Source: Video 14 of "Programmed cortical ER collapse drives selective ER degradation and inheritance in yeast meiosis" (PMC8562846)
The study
The authors film living diploid budding yeast (Saccharomyces cerevisiae, SK1 strain) going through meiosis and spore formation, and test which proteins shape and position the ER during it.

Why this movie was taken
It shows a mutant, lnp1Δ, which lacks Lnp1, a conserved ER protein linked to ER tubule junctions and thought to counteract the ER membrane-fusion protein Sey1. GFP-HDEL (green) marks the ER lumen; Htb1-mCherry (magenta) is a tagged histone marking chromatin, so it shows the nuclei. Single panel, widefield epifluorescence, cells in sporulation medium at 30 °C in a microfluidic chamber. One image every 10 min; the printed clock (hr:min) runs from 00:00 to 16:00. The caption gives 15 h 10 min, slightly shorter than the clock; the reason is not known. Parts of neighbouring cells may be in view. The still figure is a projection of three central slices; the movie is probably the same. Scale bar 2 µm.

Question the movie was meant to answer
Without Lnp1, how is the ER arranged in the cell, and does its form or position change as the nuclei divide and spores form?

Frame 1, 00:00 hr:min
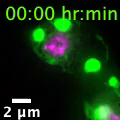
A diploid yeast cell in sporulation medium should copy its DNA once, divide its nucleus twice, and wrap the four products in new membranes to make spores. Its ER is one continuous compartment: a nuclear envelope joined to tubules and sheets, many held beneath the plasma membrane by tether proteins. Sey1 fuses tubules into junctions, and Lnp1 is thought to counteract it, keeping the network open. In normal yeast meiosis, other work shows the cortical ER leaving the plasma membrane during the second division. Deleting LNP1 asks whether that relocation needs a properly shaped network.

The main cell has not divided its nucleus: Htb1-mCherry marks a single, uneven chromatin mass about 2.5 µm wide, with a darker gap that may be the nucleolus. The histone signal cannot show whether DNA replication or recombination has begun. The ER is already abnormal. GFP-HDEL is concentrated in several intense bodies, roughly 1–1.7 µm across, while a thin cortical strand and faint reticulum near the nucleus persist. Lumen has therefore accumulated unevenly before any division. The bodies could be collapsed, densely packed ER or swollen lumen; widefield imaging cannot distinguish these. The dim region beside the nucleus is probably vacuole.

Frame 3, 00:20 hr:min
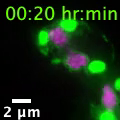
The main cell is completing anaphase of its first nuclear division. Htb1-mCherry still marks one mass at 00:10, smoother than before, perhaps because chromatin has rearranged or focus has shifted. By 00:20 there are two masses about 3 µm apart. Both lie in one cell body with no visible bud, so this is very probably meiosis I, in which homologous chromosomes separate. A faint histone haze between them probably lies in the neck of the dividing nucleus, since the yeast nuclear envelope stays closed while the spindle elongates inside. A weak GFP-HDEL rim around the lower nucleus fits that persistent envelope.

The ER's large lumen-rich bodies survive this rapid division, although one now abuts a daughter nucleus, largely because that nucleus has moved toward it. The reticulum beside the former nucleus has thinned to separate patches, suggesting local rearrangement or movement out of focus. The far cortical strand remains, so the cortex has not been broadly cleared.

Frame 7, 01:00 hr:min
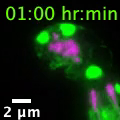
The two chromosome sets separated at anaphase I are drawing back together inside one undivided nucleus, as normal yeast does between its two divisions. The chromatin lobes, about 3.3 µm apart at 00:20, have merged by 00:30 and remain one irregular, changing mass at 01:00. The nuclear envelope of meiotic yeast stays continuous until the four nuclei form (PMC6711709), so disassembly of the long meiosis I spindle probably lets the lobes recoil. A wild-type cell filmed in the same study does this too, its lobes closing from about 4.5 to 2 µm within 40 min. The small histone-marked projections at 00:50 and 01:00 may be chromatin drawn out as meiosis II spindles form, though no spindle marker tests this.

The ER behaves in two ways. Its thin reticulum keeps remodelling, forming a small loop near the cortex around 00:40, then a patchy mesh beside the nucleus. The three large lumen-filled bodies persist with only modest shifts, and the nucleus has retreated from the one it touched. The far cortical strand has weakened clearly since 00:20. Other work places cortical ER withdrawal at the transition between the divisions (PMC6711709), so this may be its start, unless the strand is leaving focus.

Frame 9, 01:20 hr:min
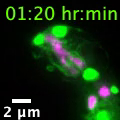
The cell is entering anaphase II: its nucleus is being drawn out along the cell's long axis, probably by two meiosis II spindles lying roughly side by side. At 01:10 the Htb1-mCherry projections have extended at opposite sides of the mass, and by 01:20 the chromatin is a narrow strand about 5 µm long that forks into two strands toward one end. The histone signal remains concentrated along the middle, so the sister chromatids have not yet gathered at the poles. A wild-type cell from the same study reaches the same drawn-out form about 50 min after its chromatin lobes part in anaphase I, against 60 min here.

GFP-HDEL strands now flank the far half of the chromatin, probably stretched nuclear envelope and adjoining ER. The thin reticulum has therefore changed with the nucleus, and a small ring lies near the cortex. The dense ER bodies persist with small shifts. The far cortical strand is reduced to faint traces, so fine ER is probably leaving this part of the cortex, unless it has left focus.

The neighbouring cell is further along: its two tapered chromatin streaks shorten into compact masses, consistent with chromosomes gathering at spindle poles in late anaphase II, although their partners are not visible.

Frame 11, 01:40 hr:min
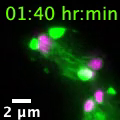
The main cell is completing its second nuclear division, in which sister chromatids separate. By 01:30 the elongated chromatin has split, leaving two side-by-side streaks at one end; by 01:40 they are two compact masses, one overlapping an ER body in this view. The single larger mass at the opposite end, next to the other two dense bodies and nearly 6 µm away, probably contains the other two sets. Two parallel meiosis II spindles explain this well, with anaphase I at 00:20 about 70 min earlier; a wild-type cell from the same study takes about 60 min between the same steps.

GFP-HDEL strands now fill the gap between the chromatin sets, probably stretched nuclear envelope and adjoining ER. The far cortical arc has faded, leaving a short fragment and small cortical puncta. Since the arc had already dwindled before the chromatin split, fine ER has probably been leaving this part of the cortex since the interval between divisions, despite the loss of Lnp1; loss of focus could contribute. The three dense bodies remain near the cell edge, so they do not collapse inward with the fine network.

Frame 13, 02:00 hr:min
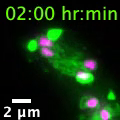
The main cell has finished separating its sister chromatids. By 01:50 the mass beside the two neighbouring dense bodies has resolved into two, so Htb1-mCherry now marks four compact sets in two pairs, which confirms meiosis II. The pairs have drawn slightly together, from about 5.6 to 5 µm apart, probably as anaphase spindles disassemble and the stretched envelope relaxes. Consistent with that, the straight GFP-HDEL strands between them have become a wavier central mesh.

The cortical puncta have almost faded, so fine ER has probably withdrawn from the visible cortex despite the loss of Lnp1. The dense bodies, which hold much of the lumen, stay at the cell edge, so any withdrawal is partial. One elongates to about 1.9 µm while overlapping a nucleus, so it can deform, but the projection cannot show whether the two are connected.

In the neighbour, a thin GFP-HDEL outline appears around one chromatin mass and sharpens by 02:00. It may be ER lining a forming spore, or nuclear envelope; without a prospore membrane marker this is uncertain. The neighbour's own dense body lies outside that outline.

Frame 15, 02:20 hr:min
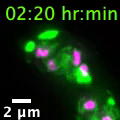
The cell leaves meiosis II and abruptly reorganises its interior, probably because the prospore membranes, which enclose each nucleus, close and the new spores round up. Little moves until 02:10; by 02:20 the two nuclear pairs have closed from about 5 to 3.5 µm apart, and the two nuclei beside the neighbouring dense bodies have spread from about 1.2 to 1.6 µm apart. One chromatin set is now a bar about 1.7 µm long, which may reflect a reshaped or rotated nucleus. Without a membrane marker, closure remains an inference, and cell rotation could contribute.

The fine ER moves with this change: the mesh bridging the pairs shrinks to a rounded patch between them, with weaker strands near the nuclei. Some may be entering spores and the rest left outside.

The dense bodies still stay at the periphery. One flattens to about 2 µm along the cell edge and separates from its adjacent nucleus, so their contact was probably just proximity. The body at the other end still overlaps chromatin.

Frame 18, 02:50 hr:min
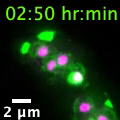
The four meiotic products are settling into compact nuclei, each with some fine ER, as expected when young spores take shape. The bar-shaped chromatin has rounded up and moved about 1.5 µm inward, dimming on the way, probably because it left focus. The nuclei now form a loose, staggered row, so the two-pair arrangement left by the meiosis II spindles is gone.

The central ER patch has dispersed. GFP-HDEL instead forms a faint outline around the outermost nucleus, patchy strands around the middle two, and an arc beside the last. Fine ER is thus probably being partitioned among spores without Lnp1, though these outlines could also include nuclear envelope or ER outside the spores.

Two dense bodies remain at the edge, beyond the nearest nuclear outline; the gap between one of them and its nucleus has widened by about 0.3 µm, which fits exclusion from the spore but does not show it. The third has become rounder and overlaps its nucleus almost completely. It may be enclosed with that nucleus or merely lie above or below it. The neighbour's dense body still lies outside its outlines.

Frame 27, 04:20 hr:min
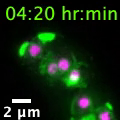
The four products are now maturing slowly as young spores, with no further division. The three clearest Htb1-mCherry masses are compact and rounder; the fourth fades and recovers, so it is probably drifting through focus.

Part of the dense ER is being reshaped. The outermost nucleus moves about 1 µm toward the cell end, and the body beside it flattens into a crescent along the cell edge, thinning from about 0.7 to 0.5 µm as it lengthens. Its companion keeps much the same size, about 1.6 by 0.9 µm, with its flat side along the cell edge. The neighbour's body narrows. Expanding spores probably press these deformable bodies against the mother cell wall, as expected if they lie outside, though no spore boundary is marked. The third body becomes irregular and slides partly off its nucleus, which weakens the idea that the two are bound together but does not settle whether it was enclosed.

Fine GFP-HDEL strands keep rearranging around the middle nuclei, while the arc beside the last breaks up by 04:20. The peripheral bodies stay bright, so if they lie outside the spores, that ER shows no sign yet of the vacuolar lysis that destroys material left outside normal spores (PMC6711709).

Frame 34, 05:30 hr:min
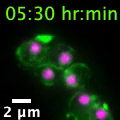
The four young spores are now laying out their own peripheral ER. By 05:10, GFP-HDEL outlines a compartment about 3 µm wide around the outermost nucleus and arches beside the last; by 05:30 arcs border the middle two as well. The nuclei sit off-centre beneath these outlines. The middle pair separates from about 1.3 to 2.4 µm, mostly after 05:00, probably as the spores expand and repack.

Two dense bodies lose their compact form as this network appears. The crescent thins gradually into a long arc, then a weak patch on the new outline, so its lumen may have spread into spore ER and it need not have been excluded. The body beside the last nucleus instead dims at 04:40, recovers at 04:50 and is gone as a compact mass by 05:10, when the cell's contents shift in one step; turning out of focus could explain much of that loss. Degradation of ER left outside is another possibility for both. The third body stays bright outside the nearest outline and shrinks only slightly, so any mother-cell lysis has not destroyed it. Dense ER can therefore probably be reshaped without Lnp1.

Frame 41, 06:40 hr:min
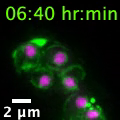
The four spores are consolidating their own ER, with the thin outlines around them becoming clearer. The clearest gain is around the upper middle nucleus, where GFP-HDEL now traces both a rim around the nucleus and a separate arc above it; the inner rim is probably spore ER, while the outer arc may be spore ER or mother-cell ER. The border of the lower middle spore sharpens while its nucleus moves only about 0.2–0.3 µm farther from the outermost and last nuclei, so repacking is now slight. Inside the outermost outline, a lumen-rich patch appears beneath the nucleus by 06:00 and spreads along the opposite edge by 06:20. Uneven lumen may be forming again within a spore without Lnp1, unless this is mother-cell ER over the spore or has moved into focus.

The surviving dense body barely changes, staying wedged between two spore outlines and the cell edge. That supports its being residual mother-cell ER, still not destroyed.

In the neighbour, irregular ER patches between nuclei round into beads about 0.5 µm wide by 05:50 and persist. Excluded ER is probably fragmenting there, perhaps as the mother cytoplasm breaks down, though no vacuole marker tests this.

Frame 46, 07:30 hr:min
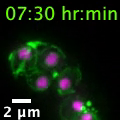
The ER left between the spores is probably breaking up or condensing while the spores keep their own. Where the two middle spores meet the last one, loose GFP-HDEL strands gather into a patch by 07:20, then by 07:30 into one compact bead about 0.6 µm wide. It resembles the neighbour's beads, which supports fragmentation of excluded ER, although a focus change could sharpen it and no vacuole marker shows lysis.

The surviving dense body also deforms slowly. Its thick wedge thins and extends a tapered tail toward an outer arc over the upper middle spore, which strengthens after 07:00 outside a fainter inner arc. Lumen may be spreading along residual mother-cell ER there, which would make the outer arc residual and the inner one the spore's own.

Inside the outermost outline, the lumen-rich patch becomes an oblique bar reaching toward the nucleus, so uneven ER there is still remodelling without Lnp1. The four chromatin masses stay compact and separate.

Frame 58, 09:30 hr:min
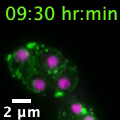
The ER outside the spores is probably fragmenting, while thin ER outlines persist around the spores, so the two pools look increasingly distinct. The bead between the spores holds until 07:50, gives way to strands and patches at 08:00–08:10, and by 08:50 a row of GFP-HDEL puncta about 0.3 µm wide lies there and remains. The surviving dense body loses its tail over the same period: that outer arc breaks into beads and the body shortens from about 2 to 1 µm. Beside the last spore, a strand condenses into a compact lump outside the outline.

Breakdown of the mother cytoplasm, as in normal sporulation, probably drives this; the persistent puncta show that destruction is incomplete, and no vacuole marker shows lysis. Small changes of focus or tilt could exaggerate individual steps. In the neighbour, one bead stays bright until 09:00 and vanishes within the next 10 min as the ER around it also changes, which suits movement out of focus better than gradual degradation.

The oblique bar I placed inside the outermost spore also breaks into puncta, mostly along its border, so it was probably residual mother-cell ER overlapping that spore. Without Lnp1, the spores still keep thin peripheral ER.

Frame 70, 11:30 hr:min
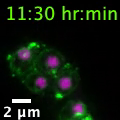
The four spores have entered a slow phase in which they and most of the residual mother-cell ER keep their positions. GFP-HDEL puncta along the border of the outermost spore become fewer and weaker, and those over the upper middle spore fade mainly after 10:50. Degradation or lumen leaking from damaged fragments could explain this, but the main cell's GFP-HDEL and Htb1-mCherry signals both fall by about an eighth from 09:30 to 11:30. Bleaching or focus drift is therefore enough to account for the overall fading, and clearance is not shown. Between the spores, loose puncta gather into a bead by 10:10, which persists less sharply.

The largest remnants change least. The surviving dense body barely shortens, and the lump beside the last spore only rounds up, so any breakdown of densely packed ER is slow. A GFP-HDEL spot comes to overlie the outermost nucleus; it may be nuclear-envelope ER or a fragment above or below it.

Thin spore outlines remain but weaken. In the neighbour, dense ER and nuclei shift abruptly between 09:50 and 10:10, probably through spore repacking or rotation, leaving a clear ER outline around one nucleus.

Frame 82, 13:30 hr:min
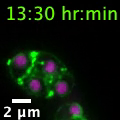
After a quiet period the main ascus turns or its spores repack in two abrupt steps, bringing residual mother-cell ER in the clefts between the spores into view. The four chromatin masses and the GFP-HDEL remnants hold their positions until 12:50. At 13:00 the cell's visible GFP-HDEL rises by about a third, while the neighbouring cell looks unchanged, so this is movement within one ascus rather than refocusing of the field. A thick wedge of dense ER now points inward beside the outermost spore, puncta crowd the central junction, the lower middle nucleus dims, and the spot over the outermost nucleus vanishes, favouring an overlying fragment. By 13:20 the nuclei shift again and a beaded strand about 3 µm long separates the outermost spore from the middle two.

Rotation about the ascus's long axis, exposing ER that lay above or below the imaged slices, probably explains most of this. Repacking as the mother cell shrank could instead have squeezed soft ER into the gaps: the outermost and lower middle nuclei approach from about 3.4 to 2.7 µm at 13:00, then lie 3 µm apart.

So much lumen signal is unlikely to be fresh ER formed within 10 min; residual ER was more abundant than the imaged plane had shown.

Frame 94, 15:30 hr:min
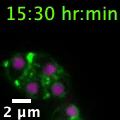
The four spores and the mother-cell ER trapped between them have reached a nearly static state, as expected of spores maturing towards dormancy. The Htb1-mCherry masses stay compact and in the same arrangement, with the outermost and lower middle nuclei still about 3 µm apart, so the repacking or turning has stopped. The beaded ER strand in the cleft does not disperse: it alternates between sharp beads and a blurred band, sharp again at 14:40–15:00, which points to shifting focus rather than repeated breaking and rejoining.

One remnant does fade. The lump beside the last spore changes slowly until 14:30, loses about 40% of its bright GFP-HDEL signal by 14:40, and then stays low. So sudden a step suits a small tilt out of focus at least as well as lumen leakage; slow degradation alone fits poorly. The dense body, by contrast, stays bright at the edge. Without Lnp1, four chromatin-containing products have formed, yet dense residual ER has persisted for more than 13 hours after meiosis II.

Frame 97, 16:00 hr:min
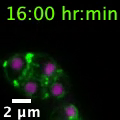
The spores and their residual ER stay essentially static through the end of the movie. The four compact chromatin masses keep their arrangement, and GFP-HDEL beads still fill the clefts. The dense body remains bright at the cell edge, and its slightly lumpier outline at 16:00 could be a focus effect. Two bright remnants still border the outermost spore, so clearance there is also incomplete. Either these fragments still hold their lumen, or GFP-HDEL is trapped in dense material that has escaped degradation.

Across the movie, loss of Lnp1 leaves much of the ER in large, lumen-rich bodies before meiosis II. The nuclei still divide into four on a near-normal timetable, so nuclear division does not require Lnp1. The thin cortical ER fades and fine strands gather around the dividing nuclei, but the dense bodies stay at the edge, so only part of the ER relocates and full withdrawal may need Lnp1. Two bodies later lost their compact form as spore outlines appeared, and one probably persisted outside the spores. A wild-type cell from the same study shows no such bodies but also keeps small GFP-HDEL flecks at its edge to the end, so without a vacuole marker, abnormally slow clearance is not established.

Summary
A yeast cell in meiosis divides its nucleus twice, wraps the four products in spore membranes and divides its ER between the spores and residual mother cytoplasm. Here, without Lnp1, GFP-HDEL already fills three dense bodies at 00:00, alongside a thin cortical strand and sparse reticulum. The chromatin, marked by Htb1-mCherry, parts in anaphase I at 00:20, draws back into one mass inside the undivided nucleus, as in controls, then resolves into four in anaphase II between 01:30 and 01:50. The cortical strand fades from about 00:30 and a central ER mesh spans the dividing nuclei, while the dense bodies stay mostly near the edge. The mesh shrinks around 02:20, probably as spores close. One body flattens into a crescent by 04:20; two lose their compact form by about 05:10 as thin ER outlines appear around the products. By 09:30 puncta and lumps lie outside these outlines, probably mother-cell remnants. One large remnant stays bright. At 13:00 the ascus turns or repacks, revealing ER in the clefts between spores, which remains to 16:00.

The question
The movie answers partly. Without Lnp1, the ER combines large, dense, lumen-rich bodies with weak fine strands (00:00), whereas a wild-type cell from the same study has a cortical network and no such bodies. The fine ER changes position: its cortical signal fades between the divisions while strands gather between chromatin sets during meiosis II (01:20–02:00). The bodies do not join that withdrawal, so relocation is incomplete and full relocation may require Lnp1. Form changes later: one body becomes a crescent (04:20), thin outlines surround four nuclei, and residual ER appears punctate (09:30, 16:00). The nuclear divisions keep near-normal timing. One main cell, moving focus and no plasma-membrane marker prevent a firm claim about Lnp1's role.

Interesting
1. Two dense bodies lost their compact form as peripheral ER outlines appeared (about 04:30–05:10). The crescent thinned gradually; the other flickered and vanished as the cell's contents shifted. Their lumen may enter spores, or they may be degraded or leave focus. Confidence is low. Photoconverting one body, with a prospore membrane marker, would trace its fate.

2. One lumen-rich remnant persists to 16:00, about 14 hours after meiosis II. Dense ER may resist vacuolar lysis, or lysis may be weak in this cell; small peripheral flecks also persist in wild type. Persistence is clear, though its cause is uncertain, and overall fading from 09:30 to 11:30 is no greater than that of the histone marker. Filming wild type and lnp1Δ with a vacuole membrane marker and an ER membrane protein would separate these, and electron microscopy would show whether bodies are packed membrane or swollen lumen.

3. The far cortical strand dwindled before the chromatin split in anaphase II, mostly between 00:30 and 01:20. Fine ER may begin leaving the cortex between the divisions, or this strand may have drifted out of focus. I moderately favour withdrawal, because strands gather around the nucleus as it fades. Full-depth imaging with a plasma-membrane marker, in many wild-type and lnp1Δ cells aligned to anaphase II, would decide.

